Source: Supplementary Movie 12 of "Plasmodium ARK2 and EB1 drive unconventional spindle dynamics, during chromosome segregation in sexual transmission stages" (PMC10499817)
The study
The authors examine the Aurora-related kinase ARK2 and the microtubule-binding protein EB1 in the sexual, mosquito-transmitted stages of the rodent malaria parasite Plasmodium berghei, using live imaging, super-resolution microscopy, proteomics and gene disruption. During male gamete formation the genome is replicated three times (1N to 8N) in about 8 min without the nucleus dividing in between.

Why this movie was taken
It is one of three time lapses describing where EB1 is during male gamete formation. A live purified gametocyte, activated in ookinete medium, is filmed in one panel by widefield fluorescence with a x63 objective. EB1 is tagged with GFP at its own gene locus (green); DNA is blue (Hoechst dye). No gene is knocked down or deleted. The caption places the cell at 2 to 3 min after activation. There are 13 frames with no printed clock or scale bar; the frame interval for this movie is not stated (5 s for comparable time lapses in the paper).

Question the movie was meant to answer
How is EB1-GFP arranged relative to the DNA in this cell, and does its shape, number or position change over time?

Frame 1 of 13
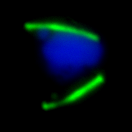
This is a male gametocyte of *Plasmodium berghei*, the blood-stage cell that the mosquito midgut triggers to make eight flagellated gametes. From other work, spindles repeatedly form and separate inside an intact nuclear envelope while DNA replication races ahead. Each spindle pole is coupled across the envelope to a basal body that nucleates an axoneme in the cytoplasm. In many eukaryotes EB1 tracks growing plus ends as comets; in the related *P. yoelii* it instead binds the microtubule lattice, covers the full length of spindles to which kinetochores attach laterally, and stays off axonemes [PMC10199041]. The tagged protein here shows whether those bundles elongate, split or move.

EB1 already decorates two long, separate bundles on opposite sides of one undivided DNA mass. Its continuous signal fits lattice binding along bundled microtubules rather than growing tips only. One bundle curves along the DNA edge; the other lies across a gap from the bright Hoechst signal, and is thinner and weaker toward one end, which finishes in a small knob. Two bundles at 2 to 3 min probably represent two spindles after an initial round of pole separation, although that separation was not filmed. Cytoplasmic axonemes are unlikely given EB1's absence from them in *P. yoelii*, though neither envelope nor poles are marked here. The faint Hoechst patch beneath the curved bundle may be a nuclear lobe or organellar DNA.

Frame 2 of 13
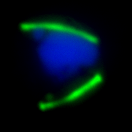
Both EB1 bundles persist as continuous structures on opposite sides of the undivided DNA; neither splits, and no comet-like spots run along them. This supports stable binding along bundled microtubules, although one interval could miss fast comets.

The DNA and the faint Hoechst patch shift together, but about three times as far as the second bundle moves in the same direction. Simple drift of the whole cell cannot explain that; the nucleus is probably turning, or the DNA is sliding past spindles held at their poles. The curved bundle's end beside that patch travels with the DNA, while its other end lags and tilts inward, leaving the bundle about 5% longer from end to end and more bowed. Microtubule growth or sliding could do this, but so could a small rotation into the focal plane; later frames must show whether it continues. EB1 is also more even along this bundle, which may be only a focus change.

The second bundle keeps its thin stretch and terminal knob. A faint EB1 spot stays beside that end, possibly a small or out-of-focus microtubule structure.

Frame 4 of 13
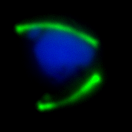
The second EB1 bundle is losing signal along its middle while both ends hold or gain it, as if it were resolving into two half-spindles. Its dim stretch lengthens in each interval, and EB1 retreats toward the bright end near the DNA and strengthens beside the knob. The ends do not move apart measurably, so stretching is not thinning the middle. In other *P. berghei* gametocytes, kinetochores first extend into a bridge whose halves then separate and contract to foci [PMC7340582]; this bundle probably already spans separated poles and is entering that later step. Microtubules may be shortening toward the poles, or overlap in the middle may be thinning. A middle segment tilting out of focus could look similar, especially as the bundle also bows. A faint bridge still joins the halves, so the count remains two bundles.

The curved bundle is still elongating, by about 7% from end to end and slightly more along its curve: its end beside the faint Hoechst patch travels with the DNA while the other end moves about half as far, inward. Repetition of this trend makes growth or sliding more plausible, without excluding rotation. The DNA remains undivided.

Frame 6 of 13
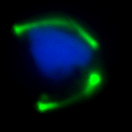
Both EB1 bundles are now becoming end-weighted, with the curved one apparently following the second after a delay. The second bundle's midzone has faded to a faint thread while EB1 shortens into a bright, rounded cap with a tail beside the DNA and a wedge at the knobbed end. Its ends keep the same separation. EB1 is probably being lost from the centre as half-spindle microtubules shorten toward poles that are already apart. Bleaching alone would not brighten the ends, although a half-spindle tilting toward end-on view could exaggerate the cap.

The curved bundle dims and broadens centrally while it bows away from the DNA. Its ends part by only about 2%, but its path lengthens by about 8%, so it is still elongating and now buckling, as microtubules would if they grew or slid between ends that could no longer separate. Its elongation therefore overlaps with loss of EB1 from its centre, though the blurred middle may also be leaving focus. The faint Hoechst patch merges with the main mass, favouring a nuclear lobe, though overlap is possible. The DNA remains undivided, and both bridges persist.

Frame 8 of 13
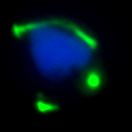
The second EB1 bundle has resolved into two separate structures: its bridge breaks first beside the rounded cap, leaving a remnant attached to the wedge that then disappears too. The cap absorbs or loses its tail and becomes a compact focus, while the wedge keeps a short tail, so EB1 now marks three structures around one undivided DNA mass. The ends stay equally far apart, so stretching did not snap the bridge. Central microtubules probably depolymerised, leaving two half-spindles at their poles; loss of EB1 alone is less likely, since in *P. yoelii* EB1 overlaps spindle microtubules through elongation and splitting [PMC10199041]. A few microtubules without EB1 could still link the halves.

The curved bundle follows: its midzone dims further while one half stays bright and sharply bounded. It first bows farther from the DNA, then relaxes, its ends keeping their separation throughout. Its elongation has therefore peaked as the midzone fails, and the relaxation could mean that the weakened middle no longer carries compression; a shift in focus could add to it. Its opposite end flares into a wedge, possibly a pole starting to form a new spindle.

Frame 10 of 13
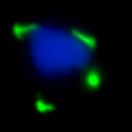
The curved spindle-like bundle has now divided as well, so EB1 marks four separate structures around one undivided DNA mass. Its dim midzone disappears almost completely in one interval, leaving a short wedge and a rod beside the DNA; the rod's last faint tail then goes. The outer ends stay almost equally far apart, drawing about 2% closer, so central disassembly or EB1 release fits better than stretching. Whether the lost EB1 dispersed or gathered at the poles is unclear: EB1 signal falls in all four structures together, probably through bleaching or display level, and the wedge's pole end loses least. Because the two bundles resolve only about two frames apart, a shared cell-cycle signal may control both, with local differences in timing.

The rod's outer end flares, and the older wedge, its tail shortening, becomes more clearly two-armed. Three of the four structures now have broad pole ends, which could be poles preparing new spindles, but none has visibly split. The rounded focus shrinks by nearly a fifth in area and dims, possibly through bleaching.

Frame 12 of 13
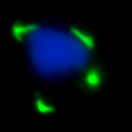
The four EB1 structures persist, and the poles are now being remodelled: central breakdown has stopped and EB1 is redistributing at the outer ends. The wedge left by the curved bundle changes most. Its flared end gains about a fifth in EB1 signal while the other three structures hold or lose a little, and it spreads by about 15% into two unequal arms across the old shaft, giving a T or arrowhead, while the shaft keeps its length. This selective gain suggests that microtubules are being added or EB1 recruited at this pole. It could reflect duplicated poles starting to move apart and build a short new spindle, as the next replication round would require, but microtubules splaying from one pole or a small tilt could look similar.

The rod also keeps its length as its flare draws out along the outer side. The older two-armed wedge hardly changes; its DNA-facing arm still tapers into the faint EB1 spot, so the two may be one structure. The rounded focus barely changes and could be a half-spindle viewed end-on. No pole has resolved into two, and the DNA remains undivided.

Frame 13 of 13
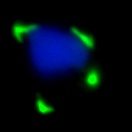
The four EB1 structures hold their number and positions, so the cell ends the movie with two spindle-like bundles resolved into four probable half-spindles around one undivided DNA mass. Remodelling continues at the pole of the T-shaped wedge: its longer arm extends a little, widening the flare by a further 6 to 10%, and its centre brightens while the rounded focus does not. The shaft keeps its length. The rod stays the same length while its flare becomes slightly narrower, and the older wedge fills in between its arms rather than opening further. The poles are therefore not remodelling in step, and new spindle assembly remains a guess, since the step is small and a shift of focus could add to it. The rounded focus is a little more oval, within what tilt or focus could produce.

Hoechst signal in the DNA core stays level; only its faint lower fringe draws in, so the movie shows no DNA loss. Any replication gain is also too small or too slow to show here. Throughout, EB1 stayed along bundles and at their ends without visible comets. Each doubling came from central EB1 loss without the ends moving farther apart at that step, which fits midzone disassembly between poles already separated.

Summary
Male gametogenesis separates replicated genomes on spindles built inside one undivided nucleus. From other work, spindle poles stay coupled across the nuclear envelope to cytoplasmic basal bodies. Here EB1 labels two probable spindles beside a single DNA mass at 2 to 3 min after activation; the 13 frames would span about 1 min if the interval is 5 s.

In frame 1 both bundles carry EB1 along their length. By frame 4 the second bundle has lost EB1 centrally while both ends stay bright. It has separated by frame 8 into a rounded focus and a wedge, as the curved bundle's middle dims. By frame 10 the curved bundle has separated too, giving four probable half-spindles that persist to frame 13, three of them with flared or two-armed ends.

The second bundle keeps its length as it divides. The curved bundle elongates first: its ends are about 12% farther apart by frame 4, and its bowed path is about a quarter longer by frame 7, although rotation into focus could contribute. It then divides without its ends parting further. Midzone microtubules therefore probably disassemble, or release EB1, between poles already apart. DNA stays one mass throughout.

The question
EB1-GFP forms two long bundles beside the DNA, one along its edge and one across a gap from the bright Hoechst signal (frame 1). Its shape and number change: two bundles become three structures by frame 8 and four by frame 10, then hold to frame 13. The second bundle's ends largely keep their places while the DNA shifts relative to them; the curved bundle lengthens and bows before it divides. The EB1 distribution shifts from whole bundles to their ends.

The movie answers clearly for arrangement and number, but only partly for mechanism. Without tubulin, pole or kinetochore markers, spindle identity is inferred, and EB1 loss cannot be distinguished from microtubule loss. In *P. yoelii*, EB1 covers whole spindles, stays off axonemes and overlaps spindle microtubules as they elongate and split [PMC10199041], which favours both the spindle reading and real microtubule loss.

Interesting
1. The bundles resolve only about two frames apart within one nucleus. A shared cell-cycle signal with local delays could trigger midzone breakdown. The near-synchrony is clear here, but its cause is a guess from one cell, and kinetochore imaging describes the later rounds as non-synchronous [PMC7340582]. Measuring delays across many cells, with and without acute inhibition of a mitotic kinase such as ARK2, would test it.

2. EB1 covers bundles without visible comets, and gathers at their ends: in the second bundle as it divides, and at the T-shaped pole of the curved one mainly afterwards (frames 10 to 13). EB1 may bind the lattice or kinetochore-attached microtubules, and may relocate locally or be recruited to new microtubules. Lattice-like labelling is fairly certain; relocation is not, because a tilting half-spindle also looks brighter. Faster 3D imaging with tubulin and NDC80 markers, plus photobleaching, would separate these.

3. Three of four pole ends flare, one into a T whose span grows by about a quarter from frame 10 to 13. They could be duplicated poles preparing new spindles. Confidence is low: only one flare keeps widening, and splaying or tilt could mimic pole separation, although both ends of a divided EB1 bridge fray in another cell of this study. Longer imaging with a pole or basal-body marker, or expansion microscopy, would tell.

